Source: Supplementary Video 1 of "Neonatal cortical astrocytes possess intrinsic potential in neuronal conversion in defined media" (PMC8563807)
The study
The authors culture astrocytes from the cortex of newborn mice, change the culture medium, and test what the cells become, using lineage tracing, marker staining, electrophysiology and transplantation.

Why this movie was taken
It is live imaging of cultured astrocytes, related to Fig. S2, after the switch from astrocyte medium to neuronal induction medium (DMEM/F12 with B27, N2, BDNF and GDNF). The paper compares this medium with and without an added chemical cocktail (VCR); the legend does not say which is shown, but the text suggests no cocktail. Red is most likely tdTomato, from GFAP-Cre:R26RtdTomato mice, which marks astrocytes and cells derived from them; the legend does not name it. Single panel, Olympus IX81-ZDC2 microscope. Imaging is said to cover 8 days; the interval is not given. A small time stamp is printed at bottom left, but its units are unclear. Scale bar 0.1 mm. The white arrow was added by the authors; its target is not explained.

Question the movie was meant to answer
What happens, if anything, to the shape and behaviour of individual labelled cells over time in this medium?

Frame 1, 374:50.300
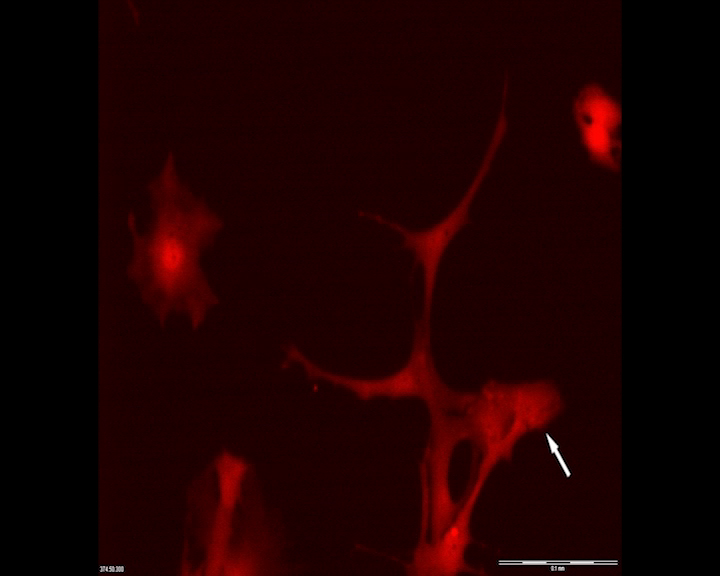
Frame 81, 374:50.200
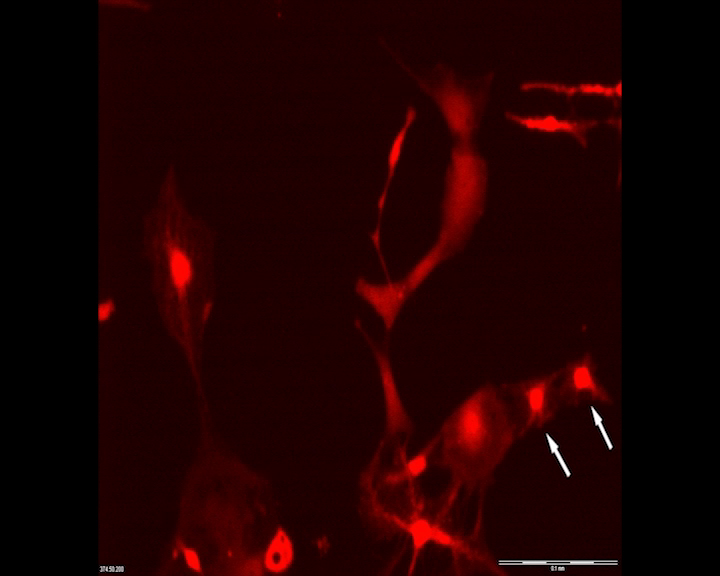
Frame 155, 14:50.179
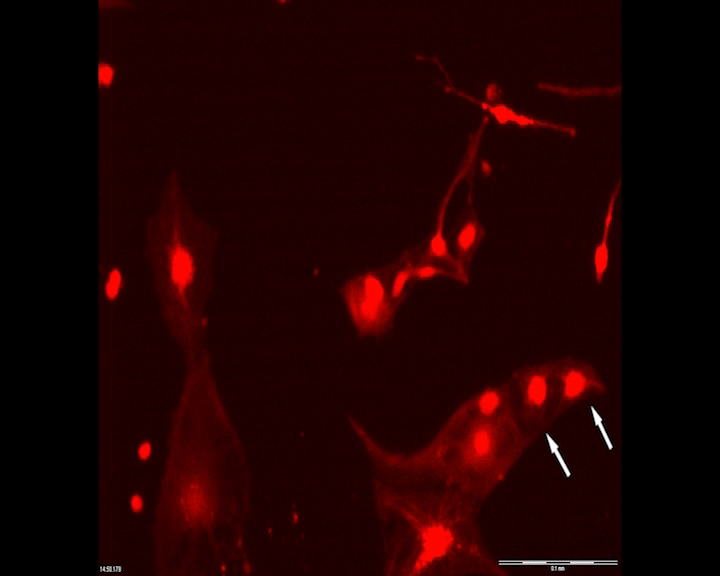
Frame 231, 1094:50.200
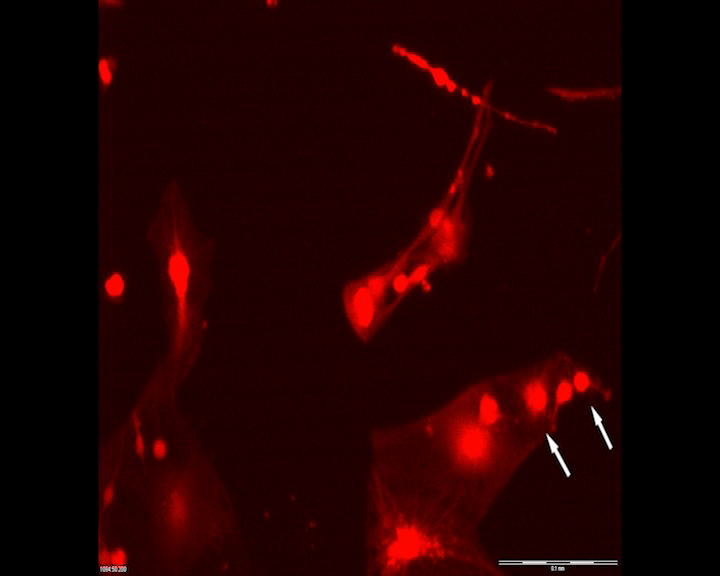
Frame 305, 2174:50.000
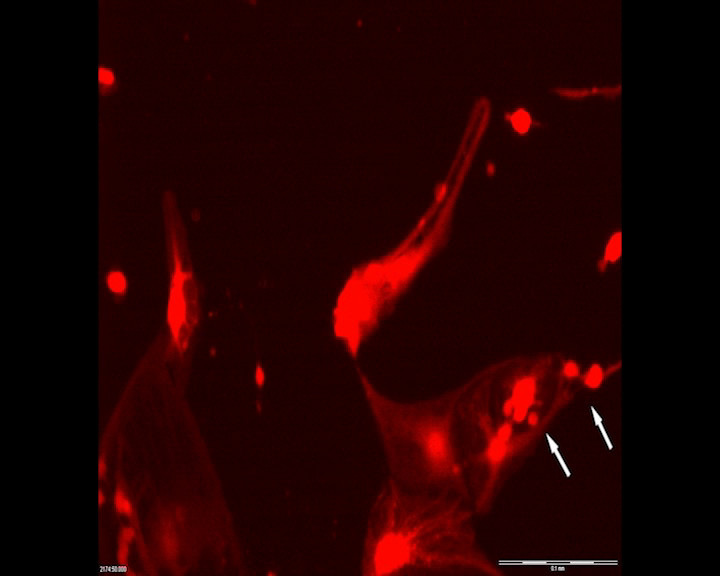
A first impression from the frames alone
An unarrowed spindle cell probably joined the arrowed site before the cluster formed, so the cluster may have at least two founders. Seen: a smooth oval body sits on a spread central cell at frame 64. A spindle cell lies nearby at 80 and 111. At 143 there is one spindle above and one below the star-shaped cell, and the lower one reaches the sheet. At 155 the lower spindle is gone and a new compact body lies over the sheet, next to the arrowed pair but not arrowed. It stays there to 231, and by 270 several small lobes occupy its place, just where the lobed mass then grows. Inference: the spindle cell moved in, settled on the flat cell and divided or broke up, so the cluster would not come from the arrowed cells alone. Six-hour steps and stamp resets leave identity uncertain. The body could instead have budded from the flat cell below. Why it matters: if right, the arrowed cells cannot be read as a single-cell lineage.

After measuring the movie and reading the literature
Unmarked third body beside arrowed cells, origin unknown
In one astrocyte culture a compact, unmarked body appears beside the two arrowed cells and its pieces later lie against the same growing cluster, but with images about six hours or more apart the movie cannot tell whether a nearby spindle cell moved in, another cell rounded up, or the flat cell underneath divided.

What decides this finding cannot be tested in this movie: no continuous track, no second colour, no nuclear or death marker, and only one event in one field. So the origin of the third body stays open.

What is seen is real. At frame 140 a thin spindle runs from a star-shaped cell to the sheet. In the next image it is gone and a compact, unarrowed body lies on the flat cell. No such extra body was there in 4 of 4 images from 40 to 115; the compact one is there in 4 of 4 images from 165 to 240. At 265 it is several lobes, and at 290 a chain of lobes lies against the inner arrowed cell's mass. The arrowed bodies barely moved, so drift is not the cause.

The spindle's role is weakly supported. The movie has 24 distinct images and its stamp resets at this very step, so the gap is unknown. A dim elongated body already lay on the flat cell at 140, before the spindle vanished. It is 21 um from the new body, against 43-76 um for parts of the spindle. I favour the dim body rounding up (60%), but nearest distance is not a test of identity, and three other bodies vanish in the same step.

Several measurements go against a confident reading. I had argued that the flat cell did not divide because its nucleus did not dim. A later apparent division of that cell shows this test is blind: the two new nuclei are as bright as the old one. Division of the flat cell is therefore a serious rival (35%). By contrast, body area does halve when the outer arrowed cell seems to divide, and shows no halving at 140-165, so the arrowed pair is an unlikely source. The lobes at 265 add neither area nor brightness, so a dying, breaking cell (35%) fits as well as dividing cells. And the spindle may have withdrawn into the star cell, which brightens strongly.

What remains is narrow: one unarrowed body probably (60%) adds to this one cluster, judged by position. Whether it is a second, unrelated founder is untested; the flat and arrowed cells touch from frame 1.

The paper passages read neither report this nor claim a single-cell lineage. Figs 1, 2, 3 and 6 show fixed cells; Fig. S2 could not be displayed. That neural clusters can be mixtures is known from neurospheres (PMC3367915). This is at most a small, unproven example of that caution.

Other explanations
(a) Spindle itself moved in as sole source: 20%. For: touches the sheet at 140, gone at 165. Against: nearer candidate; it may have withdrawn into the star cell, whose brightness in one fixed box rose 174,641 to 324,709 (my earlier figure used unequal boxes), or left the field.
(b) Flat cell divided: 35%. My earlier argument against this, that its nucleus did not dim, FAILED its control: between 240 and 265 one flat nucleus is replaced by two (apparent division), yet each later nucleus is as bright as the earlier one (40,762 and 49,379 against 47,293 at 215). That test is withdrawn. Remaining evidence against: that later pair is alike (means 207, 212) and follows a swollen nucleus (797 px2), whereas at 140 the pair is unlike (172, 225) and the 115 nucleus is 660 px2, within the 616-779 of 65-90. One control event only.
(c) Arrowed cell divided: under 10%. Here the area control works once: the outer body goes 506 px2 to two of 292 and 296 at 215-240; at 140-165 the arrowed bodies go 587 to 527 and 473 to 496, no halving.
(d) Lower-left body moved 99 um: 5-10%.
(e) Drift, focus or display artefact: under 3%.
(f) Lobes at 265 are a dying, fragmenting cell: 35%, raised because area and brightness did not grow. Rivals overlap.

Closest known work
Nearest: PMC3367915 (opened): neural progenitors aggregate even at low density, so a sphere is not proof of a clone. Same caution; differs in being floating cells, not astrocytes on a sheet. PMC4779908 (opened): review saying neurosphere clonality is not guaranteed and that adequately frequent live imaging is needed. PMC3179506 (opened): GFAP-labelled progenitors in hippocampal slices dividing mostly symmetrically; supports the division rivals. PMC8563807 (source, opened). PMC6814723 (abstract only): cortical astrocyte clones intermix in vivo. Left as new: only a possible single example in medium-driven conversion, unproven.

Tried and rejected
Drift, focus and saturation as the cause: rejected. Nuclear brightness as a division test: failed its positive control, withdrawn. Body area as a division test: passes one control (outer arrowed body, 215-240). Star-cell brightness with unequal boxes: replaced by one fixed box. Triangle about equal to patch plus spindle in brightness: dropped as evidence, measured with different radii on display-scaled, partly saturated images. Spindle profile: dips to 65 before the patch, and axes are perpendicular (-40 and +40 degrees), which weakens but does not exclude continuity. Persistence from 155 to 231 is a few images, not many. Fig. S2 could not be viewed.

